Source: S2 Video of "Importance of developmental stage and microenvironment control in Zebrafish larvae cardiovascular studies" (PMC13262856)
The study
The authors film the beating heart of wild-type (AB strain) zebrafish embryos and larvae at set ages from 24 to 80 hours post-fertilization (hpf), and at 72 hpf under different temperatures and medium pH. From the videos they measure heart rate, cardiac output and ejection fraction, using a hand-drawn region around the ventricle.

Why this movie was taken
It is the representative example for 48 hpf, in a set with 24 and 72 hpf, of an untreated embryo kept at 27 °C. It is a single grey-scale transmitted-light view with no fluorescent marker; contrast comes from the tissue itself. According to the methods, embryos sat singly in 96-well plates in embryo medium, not anaesthetised or immobilised, on an inverted microscope with a 20X objective, and were recorded for 10 s at 60 frames per second. This file has 500 frames, so its exact real duration is unsure. No clock, scale bar or labels are printed, and no structure is marked.

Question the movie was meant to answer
What does cardiac activity look like at 48 hpf, including its rate, its rhythm, how the moving parts relate to one another, and whether any blood movement can be seen?

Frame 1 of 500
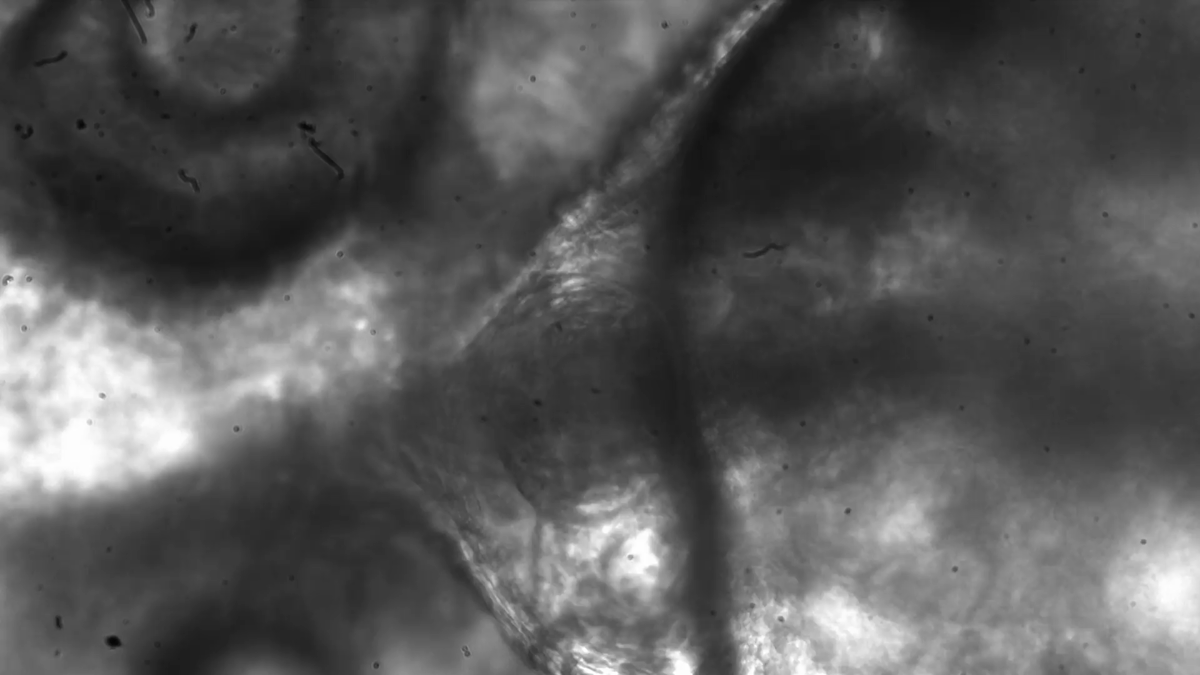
The system is the two-chambered heart of a 48 hpf zebrafish embryo, apparently seen from below. The head and its paired eyes lie on one side and the yolk on the other. The pericardial cavity fills the wedge between them, bounded by thin, fibrous-looking body wall and by the dark, curved band that is probably the front edge of the yolk. The heart should sit here, but no chamber outline is clear, and the grey central area and the bright, textured patch beside it can't yet be assigned to atrium or ventricle.

From other work, the heart tube has looped by this age. Pacemaker cells form a ring at the inflow by 48 hpf (PMC7914448), and the impulse crosses the thin atrial muscle, slows at the atrioventricular canal from about 36 hpf (PMC8558220), then triggers the ventricle, so the chambers contract in turn. The canal has a ring of endocardial cells, which builds into cushions more than one cell thick only by 72 hpf (PMC406391), so there are no valve leaflets yet. Because diffusion still supplies most of the oxygen, the embryo doesn't yet depend on this flow.

The movie probes the unperturbed beat at 27 °C: its rate, its regularity, the coupling between chambers and the blood it moves. One still image can't show whether the muscle is contracting or relaxing, and I can't identify individual blood cells, so this frame supplies only the anatomical baseline.

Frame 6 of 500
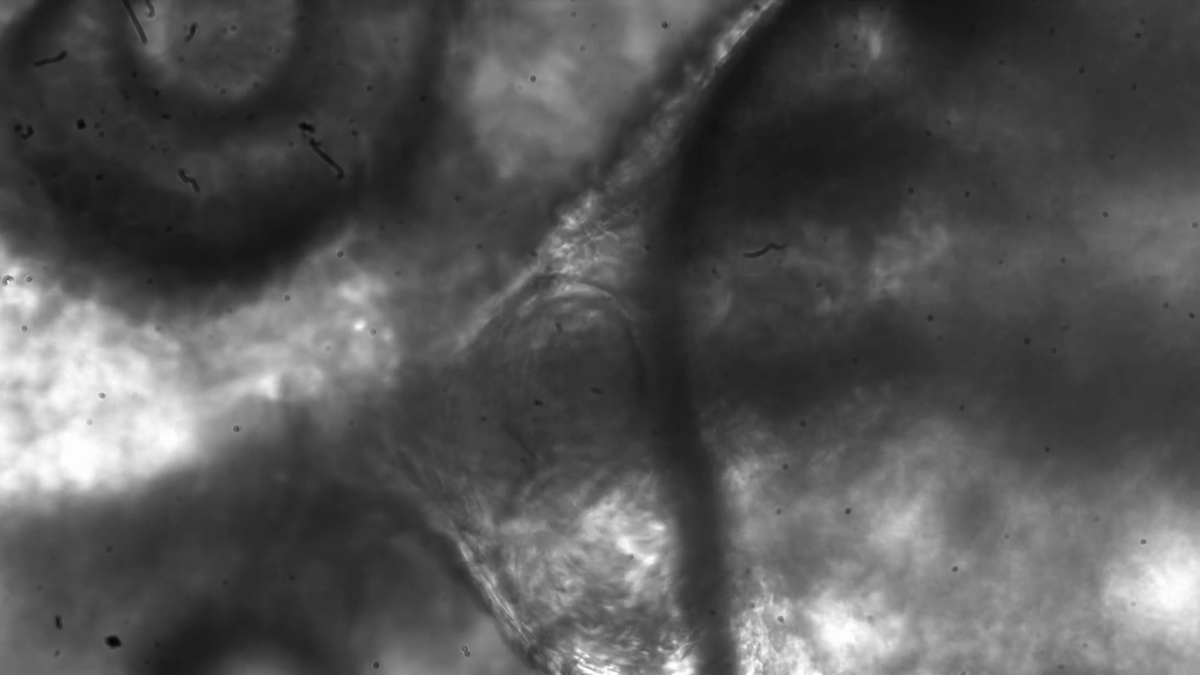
The heart is beating, and two neighbouring regions appear to be in opposite phases. The central grey area now resolves into a chamber: its curved wall sharpens, and the side facing the yolk moves steadily inward from the dark yolk margin from the first frames on, as expected when cardiomyocytes shorten early in systole. Meanwhile the textured region beside it enlarges: the thin wall that crossed it at the start travels outward almost to the body wall, and grainy, streaked texture fills the space behind it. That looks like a second chamber relaxing and filling, its grain probably being red blood cells carried in from the veins.

The likeliest reading is a contracting ventricle next to a filling atrium, which would follow from conduction delay at the atrioventricular canal. The identities remain provisional. A wall tilting through focus could mimic part of the sharpening, but not the continuous outward travel of the thin wall. At the nominal 60 frames per second this took about 80 ms, only part of a beat, so rate and rhythm can't be judged yet.

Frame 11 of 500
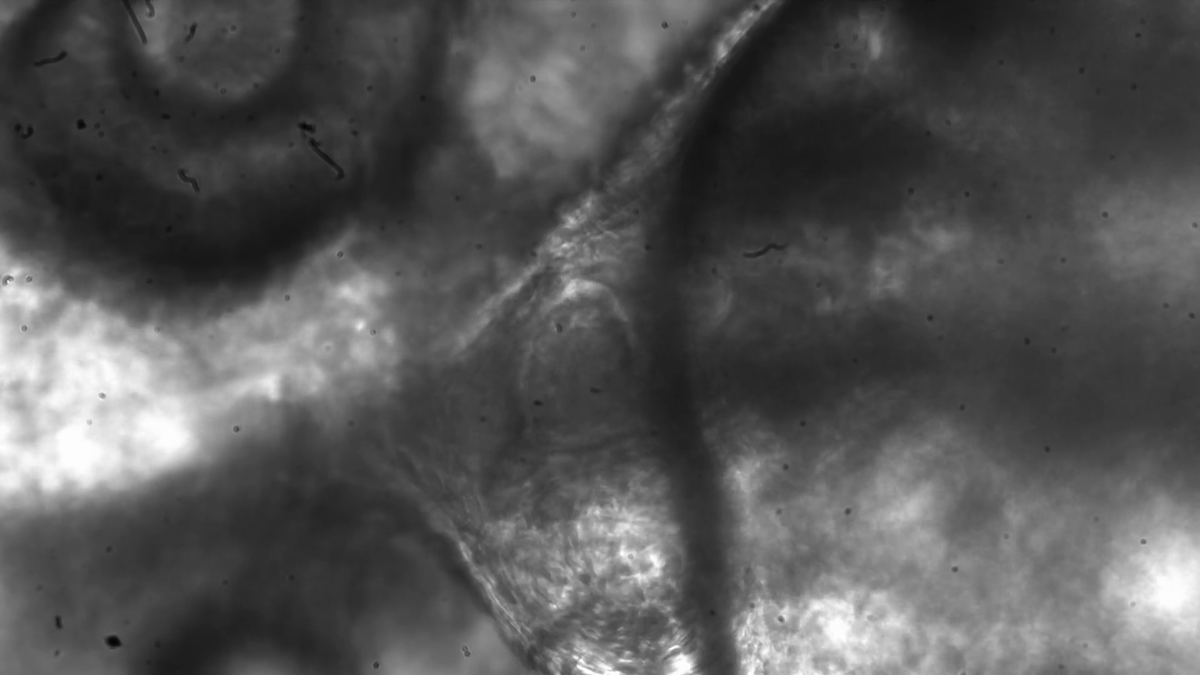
The ventricle is still in systole, and its contraction now involves the whole circumference. Its head-side wall draws inward and emerges as a distinct curved edge, while the yolk-side wall retreats a little further, so the chamber narrows, while the end of the arch near the body wall hardly moves. That arch also looks brighter and thicker, as expected if shortening cardiomyocytes bunch up and the lumen shrinks, though focus could contribute.

Meanwhile, a dark boundary appears between the chambers and shifts toward the ventricle, and the grainy region broadens behind it. This strengthens the case for a filling atrium: the contracting ventricle may be pulling the atrioventricular junction toward itself, helping draw in venous blood. The grain rearranges from frame to frame, fitting moving blood cells, but I can't follow single cells or see ejection into the outflow tract.

Inward motion has now lasted roughly 160 ms at the nominal rate, without visible relaxation.

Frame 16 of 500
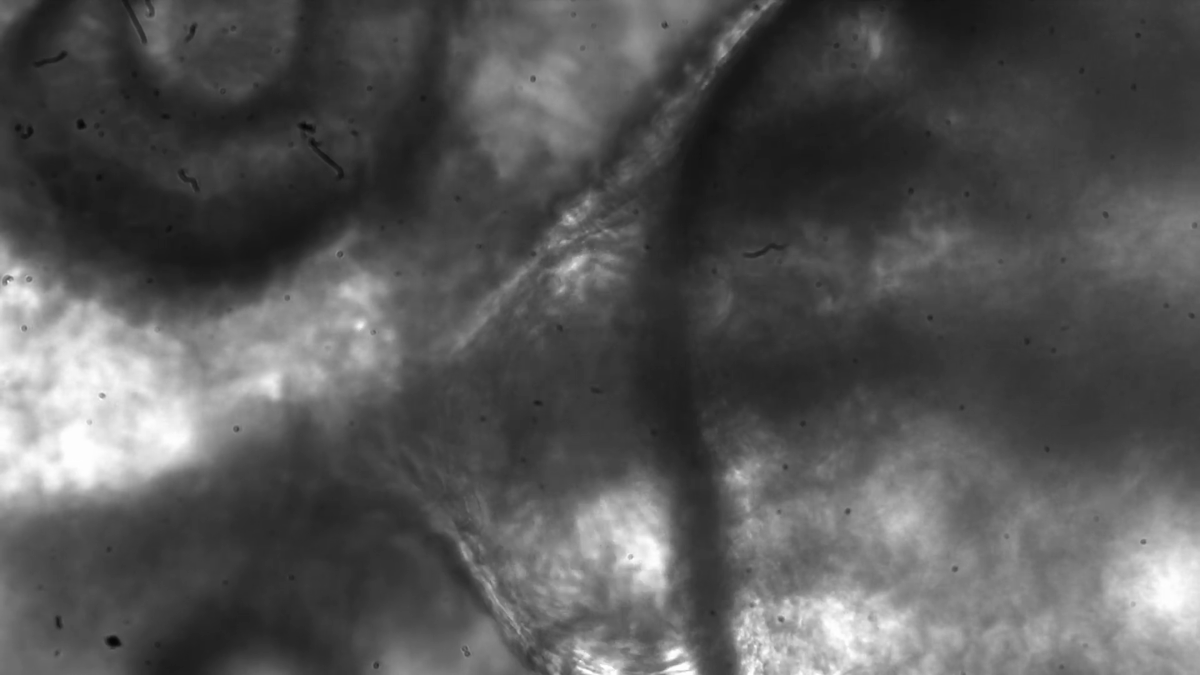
The ventricle appears to pass from systole into relaxation while the atrium starts to contract, so the chambers are trading phases. At first the ventricle's arch only grows brighter and more compact. Then, in the last two or three frames (about 30–50 ms nominally), the arch shifts outward toward the body wall and breaks into diffuse texture, and the head-side wall and the boundary between chambers fade. Sarcomeres are probably releasing as cytosolic calcium falls, letting the wall spread, although tissue leaving the focal plane would look similar.

At the same moment the atrial grain smears into curved streaks, then partly clears, leaving a smoother bright patch beside the yolk. Streaking fits blood cells moving too fast for the exposure, as expected if atrial muscle is driving blood into the relaxing ventricle. I can't follow cells through the canal, and the boundary vanished before showing any recoil toward the atrium, so filling is inferred. The turnover is faster than the preceding squeeze.

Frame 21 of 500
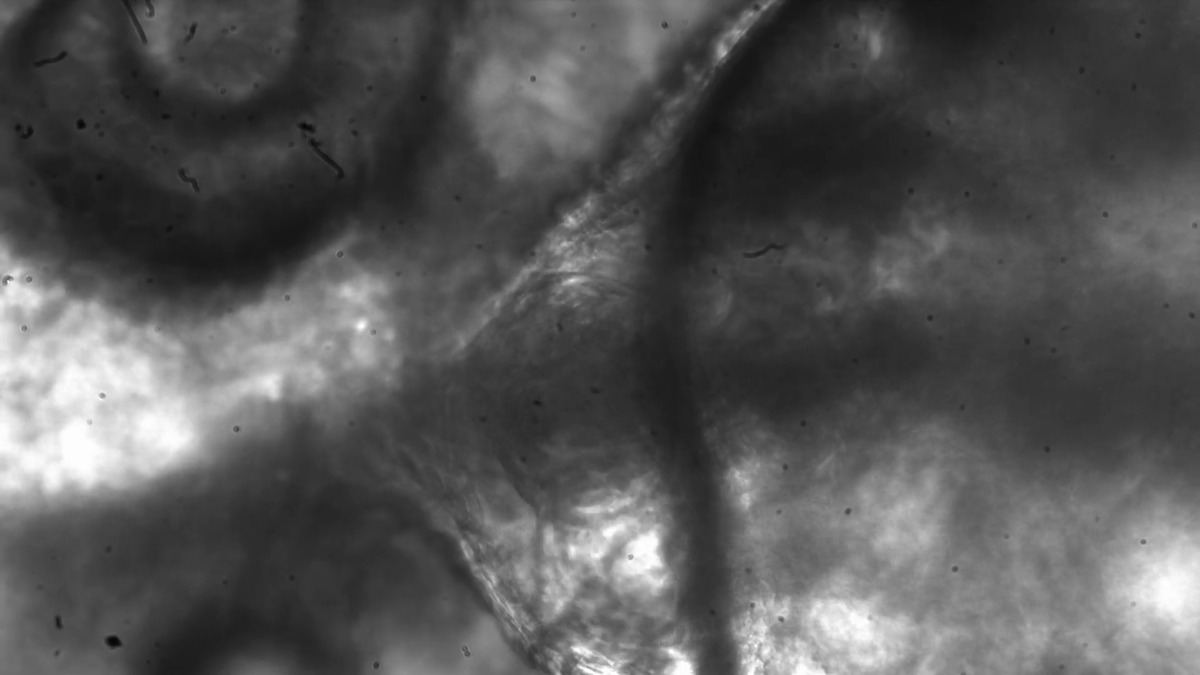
The ventricle reaches its fullest, at the end of diastole, just as the atrium finishes its contraction. The ventricle's head-side wall swings outward within about four frames of letting go, and its outline resolves again as a thin, smooth curve just inside the body-wall texture and as a darker rim on the head side. A wall this thin fits relaxed muscle stretched over a fuller lumen, unlike the bright, bunched arch of systole, although a return to focus would also sharpen it.

Over the same interval the smooth bright patch in the atrial region breaks into coarse folds and curved bands along the ventricle's border, and the thin atrial wall sweeps in from the body wall until it crosses the chamber, as it did at the start. It is probably being drawn inward and crumpled as the lumen empties. Some of the streaking I attributed to fast blood cells may therefore be wall folds.

The ventricle is widest at about frame 20, and by frame 21 its yolk-side wall has already begun to edge inward. There is thus no clear pause between atrial emptying and the next ventricular contraction; the delay at the atrioventricular canal probably fits within the four or so frames of atrial contraction. The heart is almost back in its starting configuration, which puts one beat at about 20 frames.

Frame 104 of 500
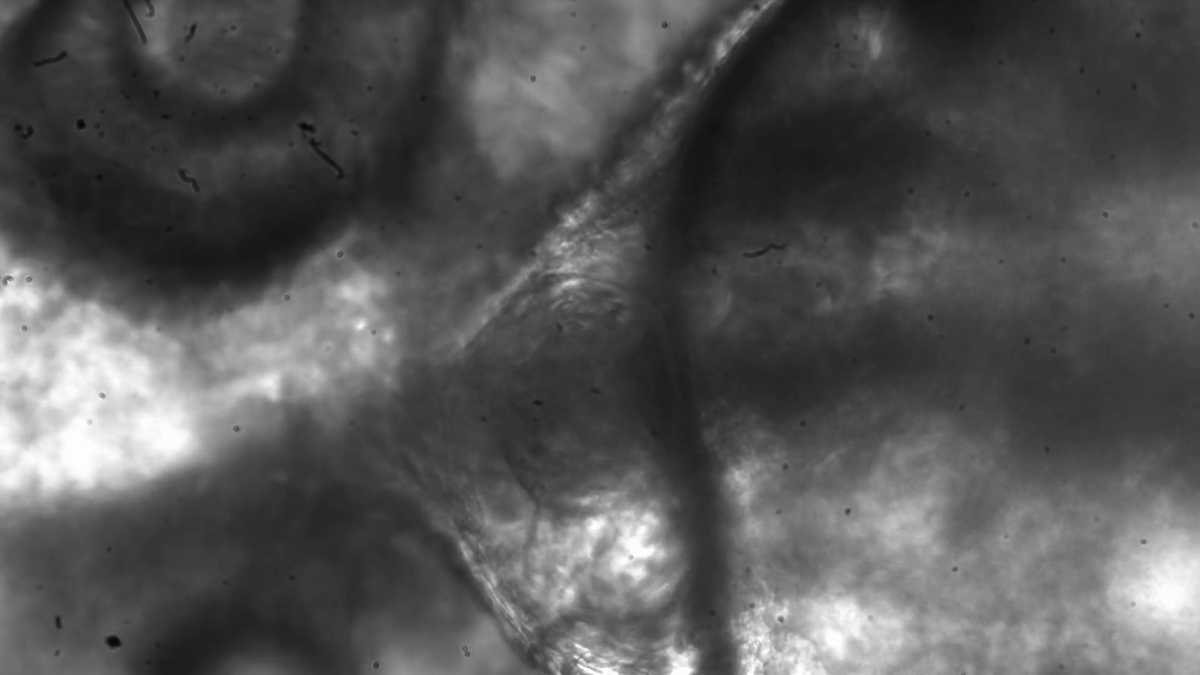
The heart is sustaining a repeating, one-to-one atrioventricular beat. After four more cycles the ventricle has passed its fullest, near frames 101 and 102, and is just starting to contract: its yolk-side wall is moving inward and the inset atrial wall has begun to travel back out. Neither chamber shows a lasting change in size or position. The beats repeat the first: the ventricular walls draw in over about nine frames, the compact oval is then held for about seven, and the walls spring out within about four, while the atrium smooths, brightens and folds.

One cycle takes about 20.4 frames, or about 177 beats per minute at 60 frames per second (147 if 500 frames span 10 s). The ventricle lets go once per cycle, at evenly spaced intervals, which fits a steady pacemaker.

The ventricle is therefore contracted for most of each cycle and refills only in the short window when the atrium empties. The interchamber boundary, drawn into the ventricle during systole, reappears as curved bands bowed toward the atrium, which supports ventricular filling. Atrial grain returns with each ventricular contraction, probably as incoming blood cells, but passage through the canal and ejection remain unresolved.

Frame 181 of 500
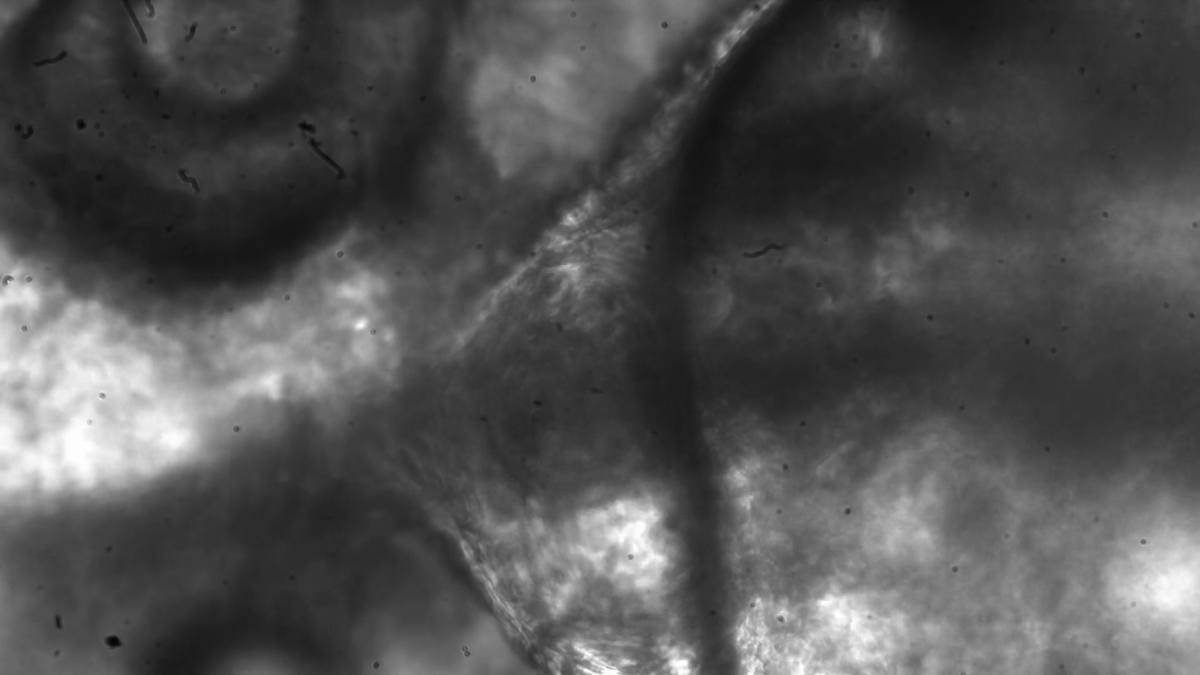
The heart keeps the same beat, with neither chamber visibly dilating or shrinking overall, so the pacemaker and atrioventricular conduction appear stable. Matching phases recur about 20.4 frames apart, or about 177 beats per minute at 60 frames per second (147 if 500 frames span 10 s).

In the latest beat, the ventricle closes into a small oval with a faint inner contour inside its outer arch, probably the inner face of a thickening wall around a shrinking lumen, and holds that shape for several frames. The atrium meanwhile fills with fine grain. Then, around frame 178, the oval disappears within about three frames and the atrial grain smears along the line toward the ventricle. That direction supports blood entering the relaxing ventricle, although moving wall could also blur this way, and ejection remains unseen. The atrium is now smooth and bright again, with its wall moving inward, so it is probably still contracting; the ventricle is widening and is about two frames short of its fullest, whereas at frame 104 it had already begun to contract.

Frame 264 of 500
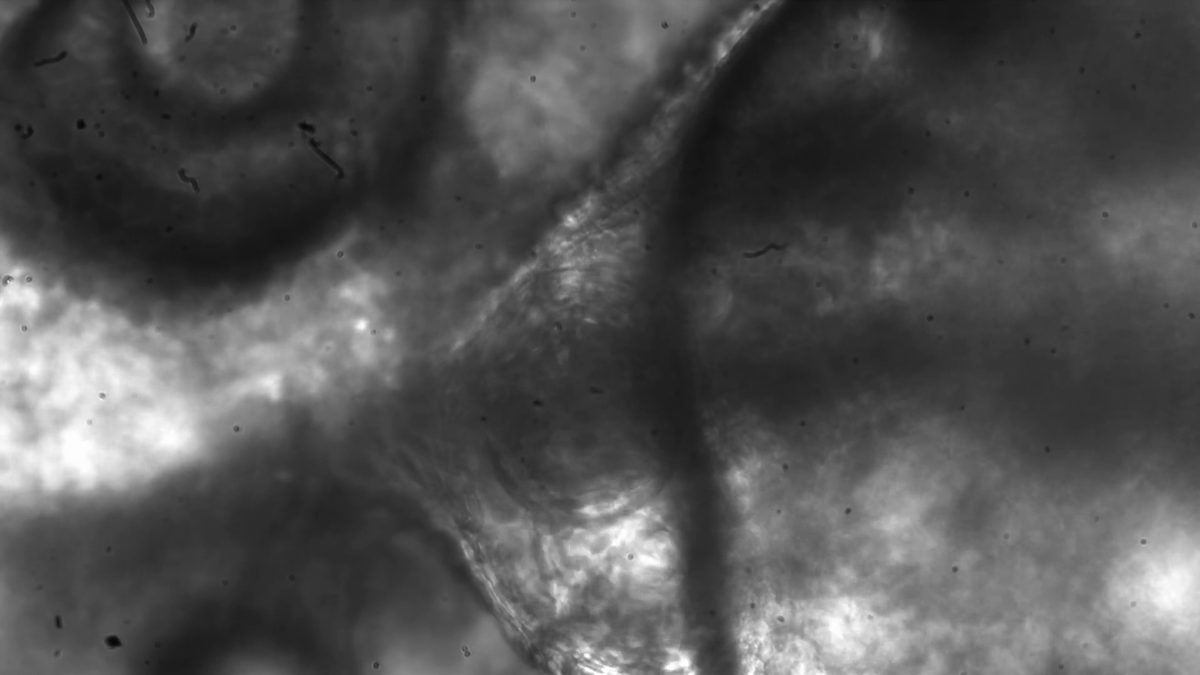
The pacemaker keeps the ventricle and atrium in the same alternating beat, with no drift in the size or position of either chamber. The ventricle is now at its fullest, at the end of diastole, and the folded atrial wall almost repeats its arrangement of about 20 frames ago. The four beats since frame 181 have each taken a little over 20 frames, so the rate remains near 177 beats per minute at 60 frames per second (147 if 500 frames span 10 s).

In the latest beat, the ventricle narrows over about nine frames, stays compact for about seven more and then springs open within about four. While it is contracting, the boundary between chambers moves into the ventricle and distinct grains, probably red blood cells, spread through the atrium. That grain forms a new pattern on each beat, whereas the atrial folds return almost unchanged, so the grain is probably carried in by blood and the folds belong to the wall.

Small specks now show inside the relaxed ventricle near its far arch. They too lie in mostly different places from one beat to the next, which fits arriving blood cells better than fixed muscle texture, but they are faint and I can't follow one through the canal. Ejection remains unseen.

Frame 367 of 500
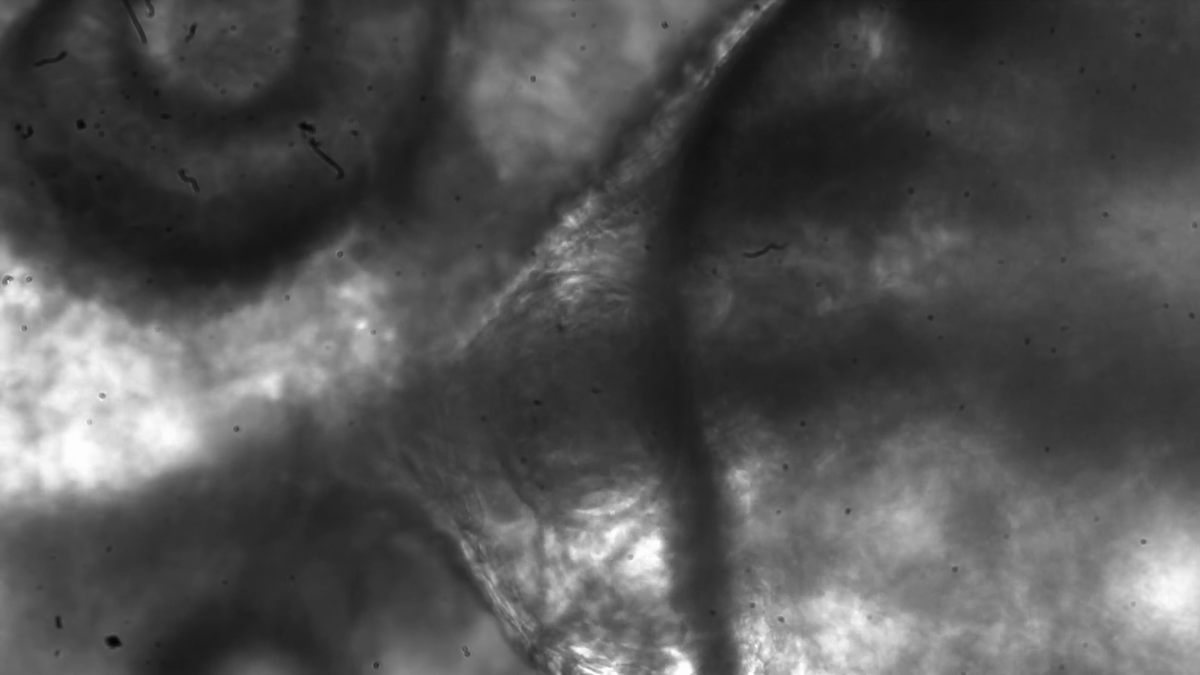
The heart's rhythm remains steady, and neither chamber shows a lasting change in size or position. The ventricle is again at the end of diastole, at the point of starting to contract, with the atrium at its smallest. Five beats of just over 20 frames separate this state from the one at frame 264. That is about 177 beats per minute at 60 frames per second (147 if 500 frames span 10 s), and the ventricle lets go once in each of those beats.

In the latest beat, the inset atrial wall moves outward to the body wall early in ventricular systole and grain fills the space behind it, as expected if venous return refills the atrium. A thin dark line, probably the atrioventricular junction, shifts toward the ventricle while it squeezes, then is lost within about three frames as the ventricle relaxes.

Speckle near the ventricle's far arch returns at this phase, but its pattern only weakly repeats that of earlier beats, unlike the contracted ventricular wall, which repeats well. Arriving blood cells therefore remain likelier than wall texture alone. Ejection and any backflow remain unresolved.

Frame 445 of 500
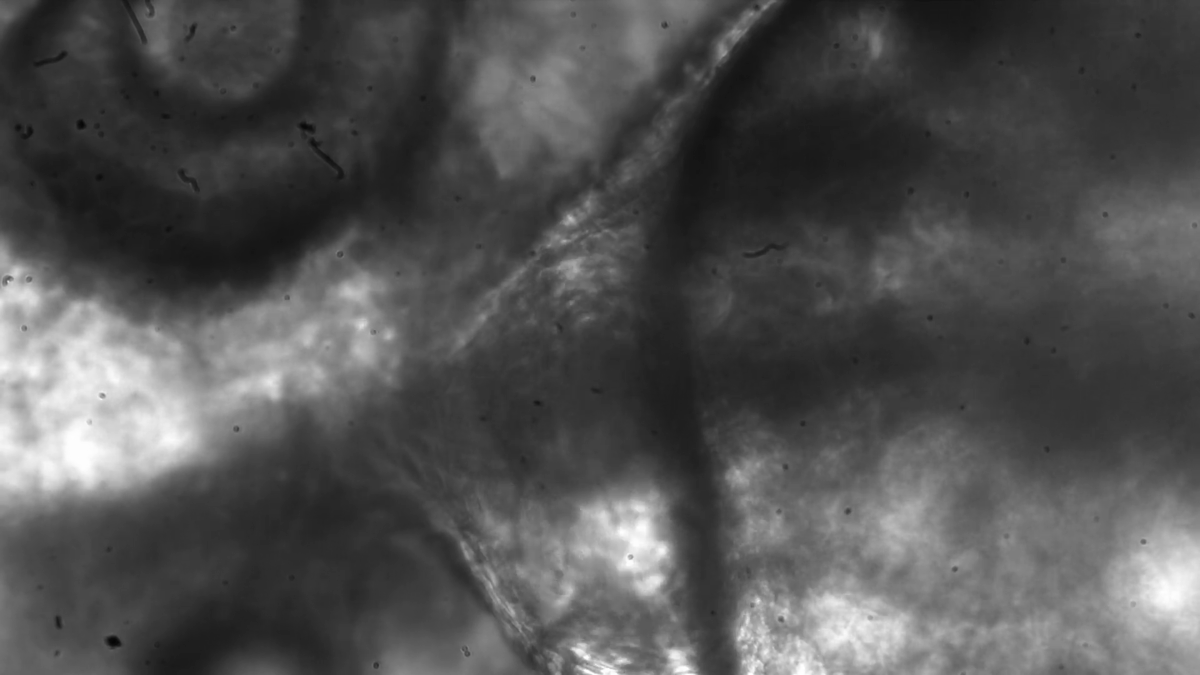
The heart has carried its alternating beat to near the end of the movie without visible dilation, shrinkage or loss of coupling. The ventricle has just relaxed, and the atrium is probably in early contraction. This state closely matches frame 181, 264 frames earlier, fitting 13 beats of about 20.3 frames: roughly 177 per minute at 60 frames per second, or 148 if 500 frames span 10 s. A stable pacemaker fits, though I haven't checked every beat.

In the latest beat, the ventricle narrows to an oval over about ten frames and loses it within about five. Meanwhile the atrial folds give way to elongated grains in curved rows, which suggests blood cells swirling in with venous return. The grain starts merging into the smooth bright patch while the ventricular arch is still fading, so atrial contraction probably begins as the ventricle relaxes. Canal flow, ejection and backflow remain unresolved.

